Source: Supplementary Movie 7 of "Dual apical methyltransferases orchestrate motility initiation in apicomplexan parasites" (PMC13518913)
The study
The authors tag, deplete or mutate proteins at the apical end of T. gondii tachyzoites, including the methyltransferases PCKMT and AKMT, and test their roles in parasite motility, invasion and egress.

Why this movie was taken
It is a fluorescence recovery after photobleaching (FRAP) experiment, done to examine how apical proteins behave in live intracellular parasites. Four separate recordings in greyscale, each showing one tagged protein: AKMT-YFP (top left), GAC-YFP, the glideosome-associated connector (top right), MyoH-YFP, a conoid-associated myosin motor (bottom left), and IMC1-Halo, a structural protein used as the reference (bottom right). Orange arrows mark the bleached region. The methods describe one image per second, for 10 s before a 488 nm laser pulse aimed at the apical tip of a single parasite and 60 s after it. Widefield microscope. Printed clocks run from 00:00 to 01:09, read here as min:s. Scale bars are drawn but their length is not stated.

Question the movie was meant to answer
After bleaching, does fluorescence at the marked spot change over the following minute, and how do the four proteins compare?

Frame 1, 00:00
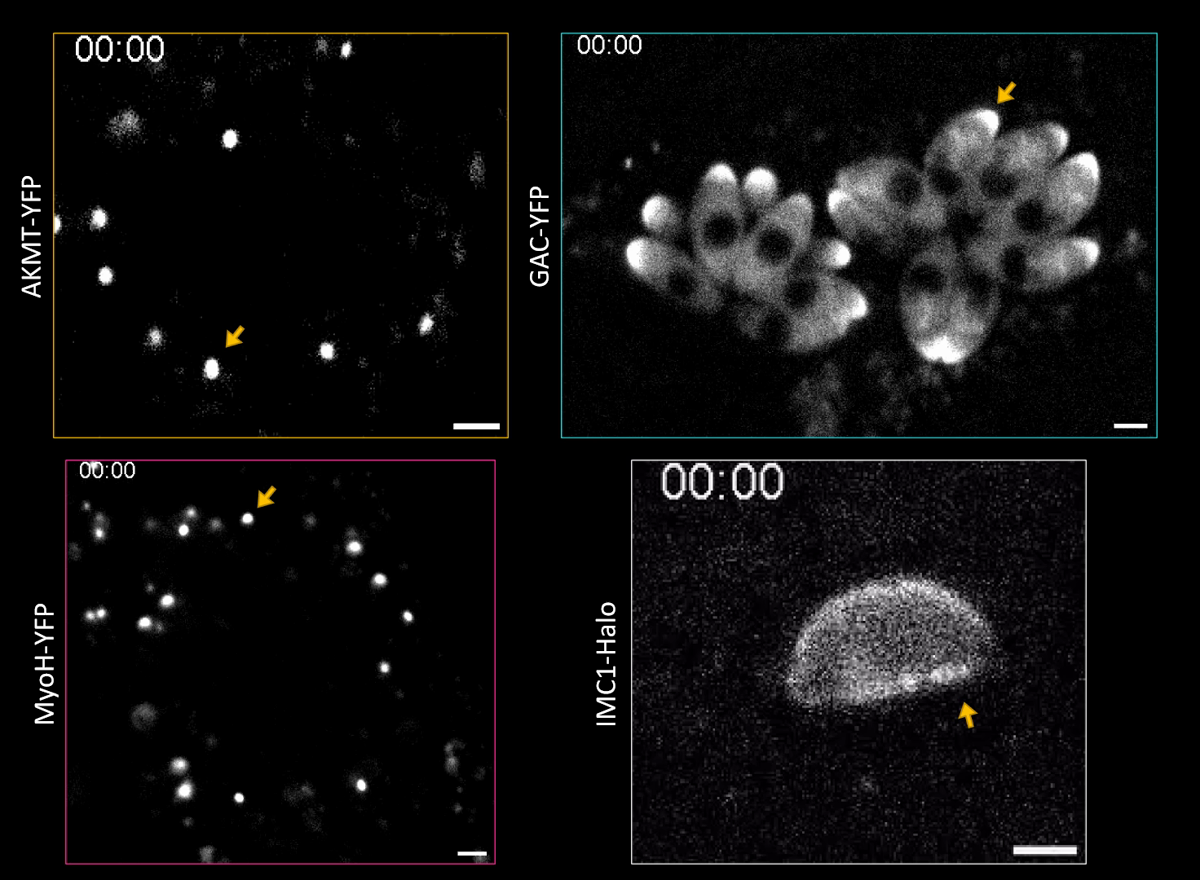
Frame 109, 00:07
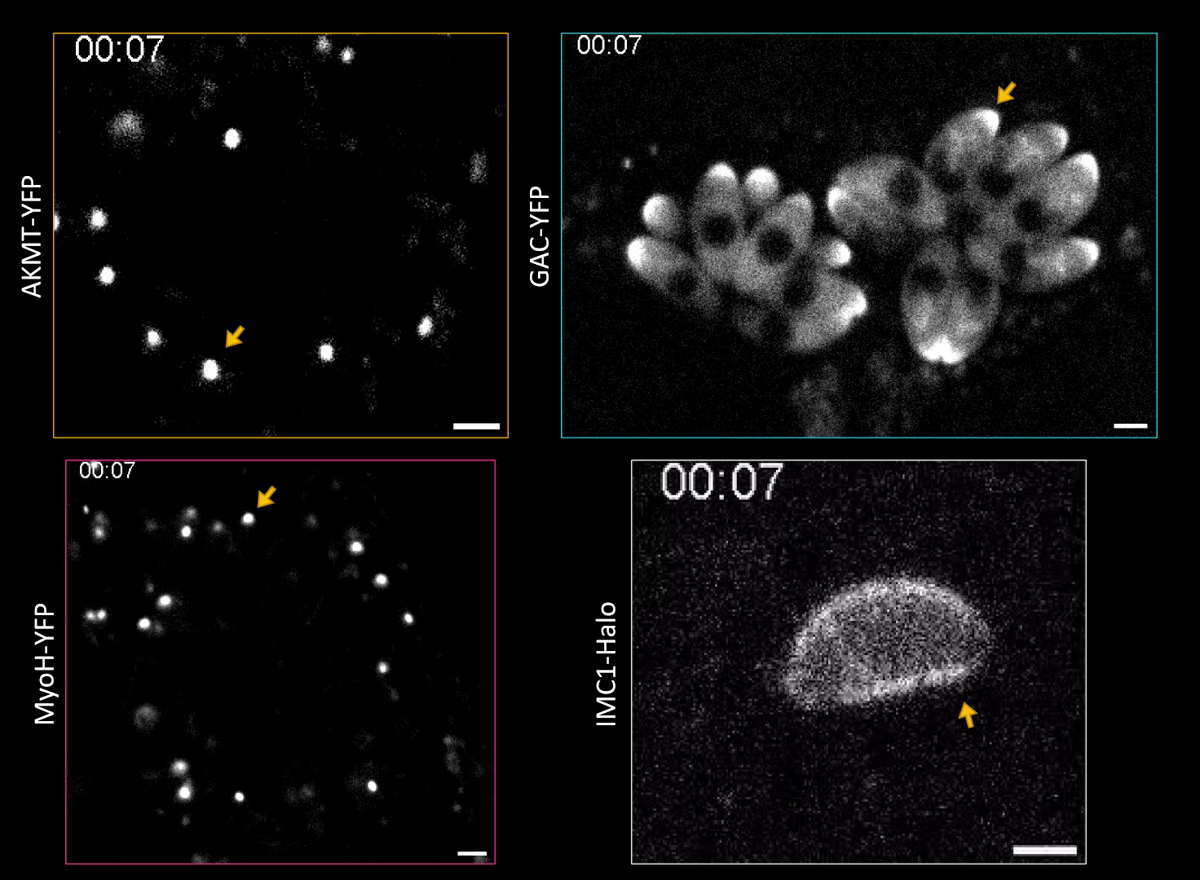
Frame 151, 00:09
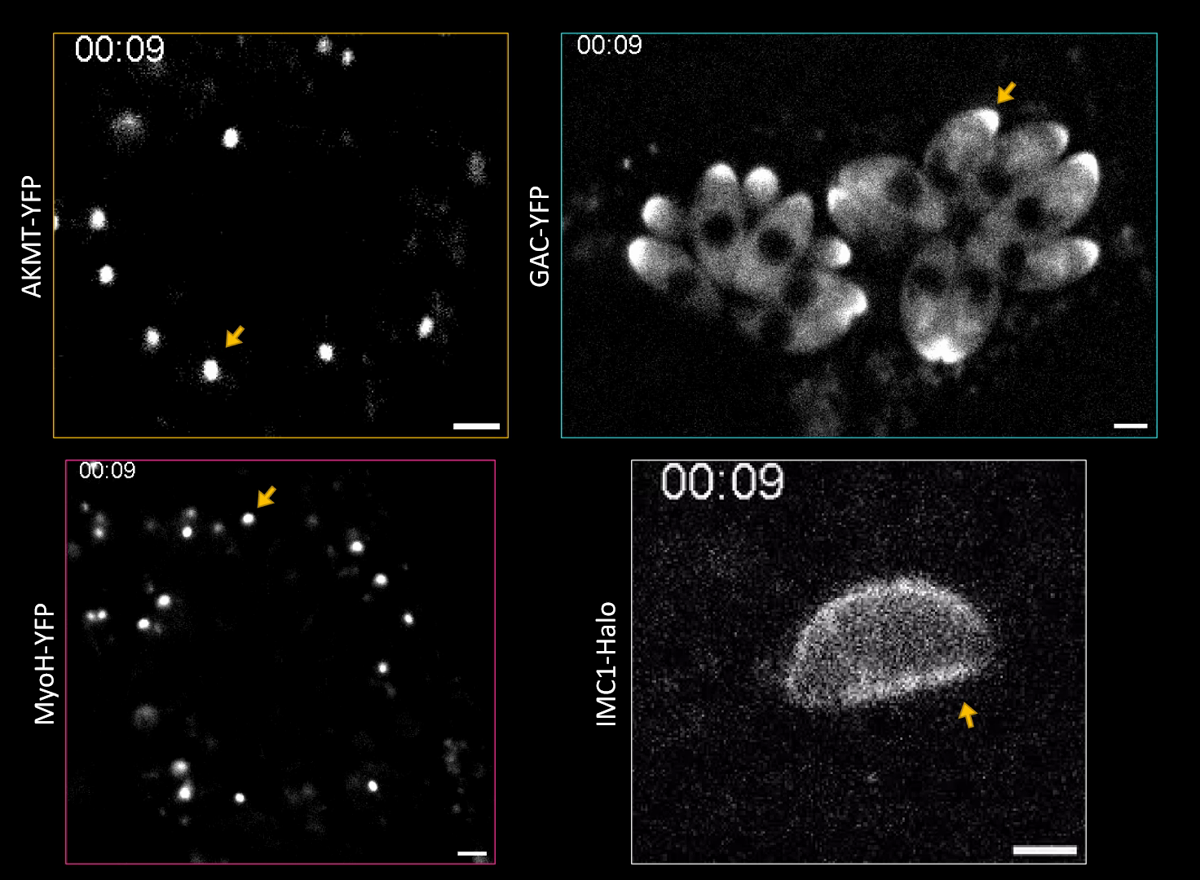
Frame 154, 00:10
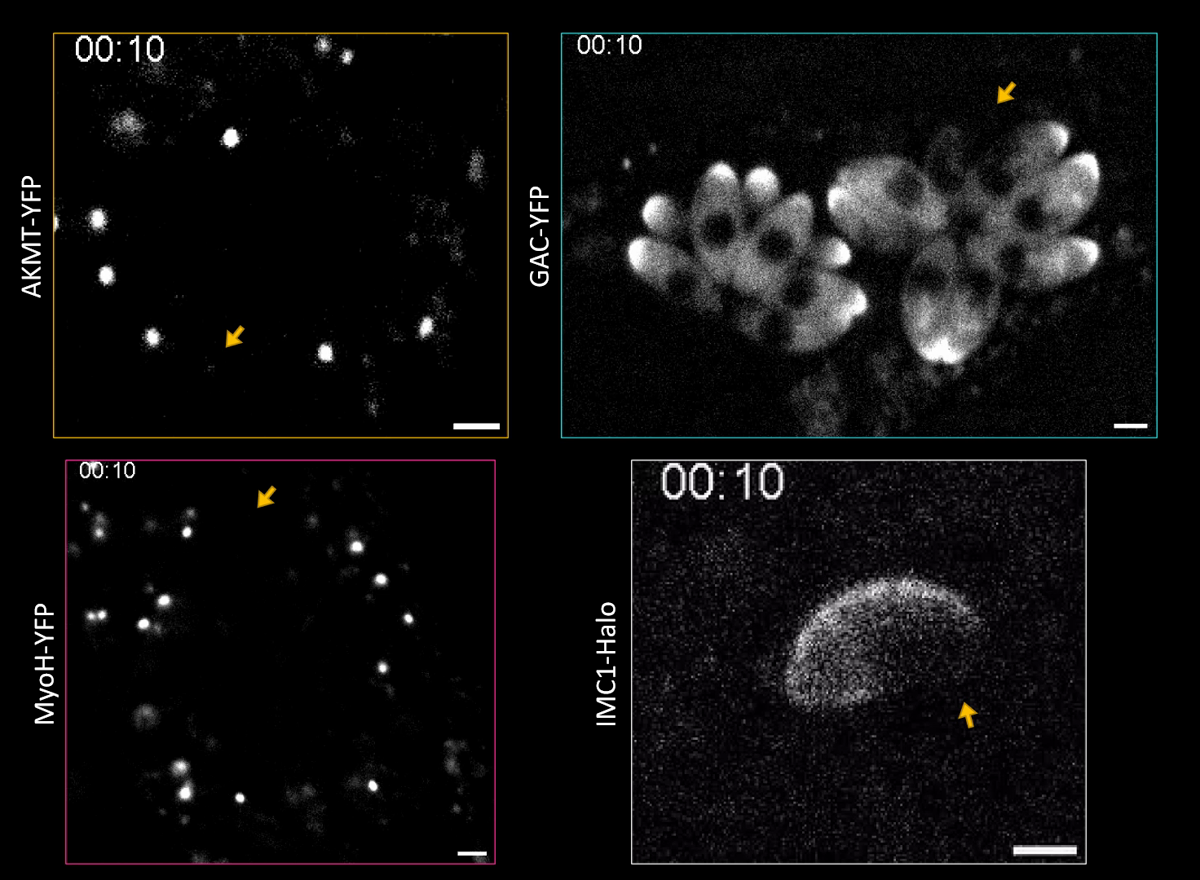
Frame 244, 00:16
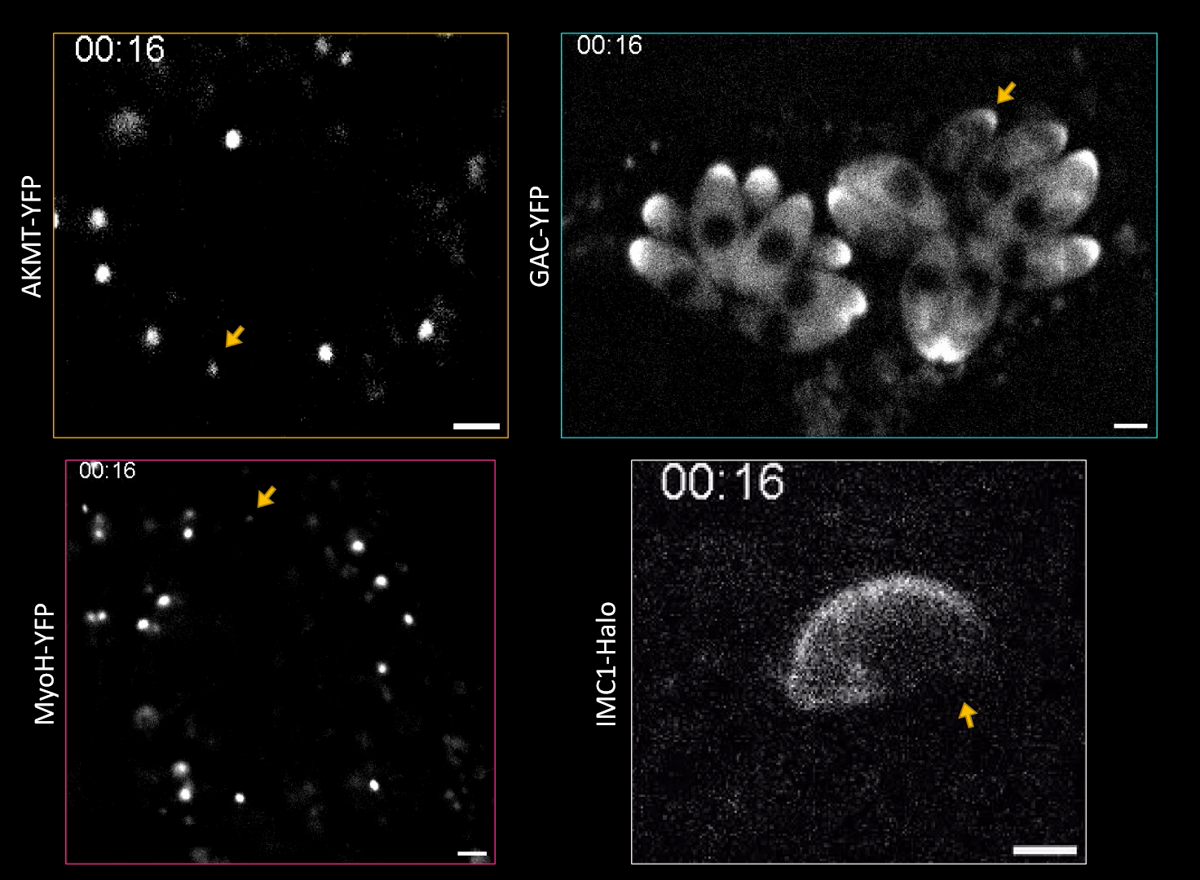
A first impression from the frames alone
An untouched GAC cap loses signal within about a second while the same cell's bleached flank refills. Seen in frames and recorded in the notes: at 0:10 the neighbour's flank is at about a third and its cap at full brightness. By 0:11 the flank has refilled and the cap has lost about a quarter. Inference: bleached GAC from the flank swaps with fluorescent GAC at the cap, so the cap is a fast-exchanging store. A distant loss paired with a local gain is hard to explain by YFP dark-state recovery, which makes this accidental test cleaner than the marked target. A late effect of the pulse or a small focus change could contribute.

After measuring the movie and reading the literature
Untouched parasite tip dims as clipped side refills
In one Toxoplasma parasite whose side was accidentally clipped by a bleaching laser, the untouched bright tip lost about a quarter of its GAC signal within one second while the side partly refilled, which fits fast mixing of GAC through that cell but does not settle how tightly it is held at the tip.

The test that would show how long GAC is held at the apex came out inconclusive, and everything here rests on 1 of 1 clipped parasite in one display-processed recording.

GAC links actin filaments to surface adhesins in Toxoplasma. In resting parasites it forms a bright apical cap above a cytosolic pool. The source paper bleached tips and concluded that the two pools exchange, with a GAC half-time of 8.9 s. In this recording the pulse also clipped the flank of the next parasite and left its cap bright, which asks whether an untouched cap loses signal when the body is bleached.

What is seen: the cap is at 1.11 of its pre-pulse level at 0:10 and 0.75 at 0:11, then stays there. The step is about eight times the usual scatter, though part of it is the unexplained high value at 0:10. The flank rises from about 0.56 to 0.71-0.74 by 0:12, to the cell average and not to its old level. Whole-cell signal stays at 0.70-0.76. None of ten other caps steps by more than 4%. Copied video blocks and lateral drift are excluded; axial movement is not.

What I infer: GAC left after the bleach mixed through this cell within about a second. A late second pulse or dark-state recovery would change the cell total, and neither pairs a cap loss with a flank gain. The balanced budget needs a roughly linear display, which I cannot verify.

What is untested: whether bound GAC exchanged, or only free cytosol over the cap. Excess of cap over cytosol should stay at 1.0 for a static pool and fall to about 0.73 for full exchange. Compact masks gave 0.72-0.95; the extreme tip edge kept 0.83-0.90 of its signal; assumed display gamma moved the result from 0.97 to 0.58; and untouched sister caps scattered from 0.50 to 1.03. So 'fast-exchanging store' is partly supported, at about even odds.

In the one target, the cap recovers with a raw tau near 1 s and its cytosol with 8.5 s, which would suit slow refilling of a depleted cell. But the target's total also rises quickly from a source I cannot identify, and the fitted cap tau reaches 8 s with some reference cells.

GAC exchange is already in the paper. In the passages read, the loss from an unbleached cap is not; Fig. 6 could not be opened. Paired loss and gain is known for free GFP between connected parasites over about a minute. Body bleaching in raw data at 10-20 images per second, beside free YFP, would decide.

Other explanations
1. Only free cytosolic GAC moved and a good part of the bound cap stayed. About 45-50%; compatible with cell-wide mixing, so it competes only with the bound-pool claim. For: tip edge 0.83-0.90, residual contrast 0.046, excess up to 0.95. Against: compact core falls to 0.73-0.80, where a fully static excess would leave about 0.83 on a linear display (inference from the values).
2. YFP dark-state recovery. Cannot lower a cap, and the neighbour's total does not rise. But the target's whole-cell signal rises 0.09 to 0.36 in three seconds while this neighbour's does not fall, so reversible bleaching or supply from elsewhere may operate there and could add to flank gain. About 3% as sole cause.
3. Focus or tilt change of this one cell. Lateral shift at most 0.15 px, 10 other caps steady, change lasts a minute; axial motion was not measurable, and the 0:10 excess could be a transient. About 6%.
4. Late or still-scanning pulse on the cap. Target and flank rise in the same interval, adjacent cap untouched; exact pulse timing unknown. About 3%.
5. Codec or display artefact. Block-edged offsets exist and may feed the 0:10 excess; the step is about 8 SD and lasting. About 3%.
6. Inflow from sisters. Not needed for the one-second step, untested for the later minute.

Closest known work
NEAREST: PMC13518913 (source; opened): same protein, recording and conclusion of apical-cytosol exchange. Left as new: the loss from an untouched cap in 1 cell, and its one-second timing.
PMC5477499 (opened, FRAP passages): free GFP refills bleached parasites in about 1 min while connected neighbours dim; same loss-gain logic, but between cells and with an inert protein.
PMC6372287 (opened, passages): same intercellular GFP FRAP; GAC discussed, no GAC FRAP in passages read.
PMC5375643 (opened, FRAP passages): free GFP recovery between parasites visible from 20 s; labelled F-actin in the cytosol recovers within 20 s; not GAC.
PMC10125020 (opened, passages): GAC at preconoidal rings and in cytosol; no FRAP passage found.
PMC3164638 (opened, passages): AKMT leaves the apex within minutes after ionic change; different protein and stimulus.
Jacot et al. 2016, the original GAC paper, was not found in the open collection and not read.

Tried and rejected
Withdrawn: 'most of the bound pool exchanged, 70%' and the excess of 0.77 +/- 0.02 as proof. Varying mask, reference, baseline and gamma, and running sister caps as controls, showed the test cannot decide.
Rejected: repeated frames and copied codec blocks; lateral drift; saturation hiding sister dips (rim pixels).
Limited: IMC1 shows no refill by eye on difference images, but it is a different, immobile protein and not a control for free diffusion. AKMT and MyoH offer no clipped neighbour with measurable cytosol.
Not read as a sealed cell: sisters fade 9-33% over the minute, so inflow could balance fading in the flat neighbour trace.
Target fits: tau 1.2 s raw and 1.5-8 s after correction by different reference cells; only one target.

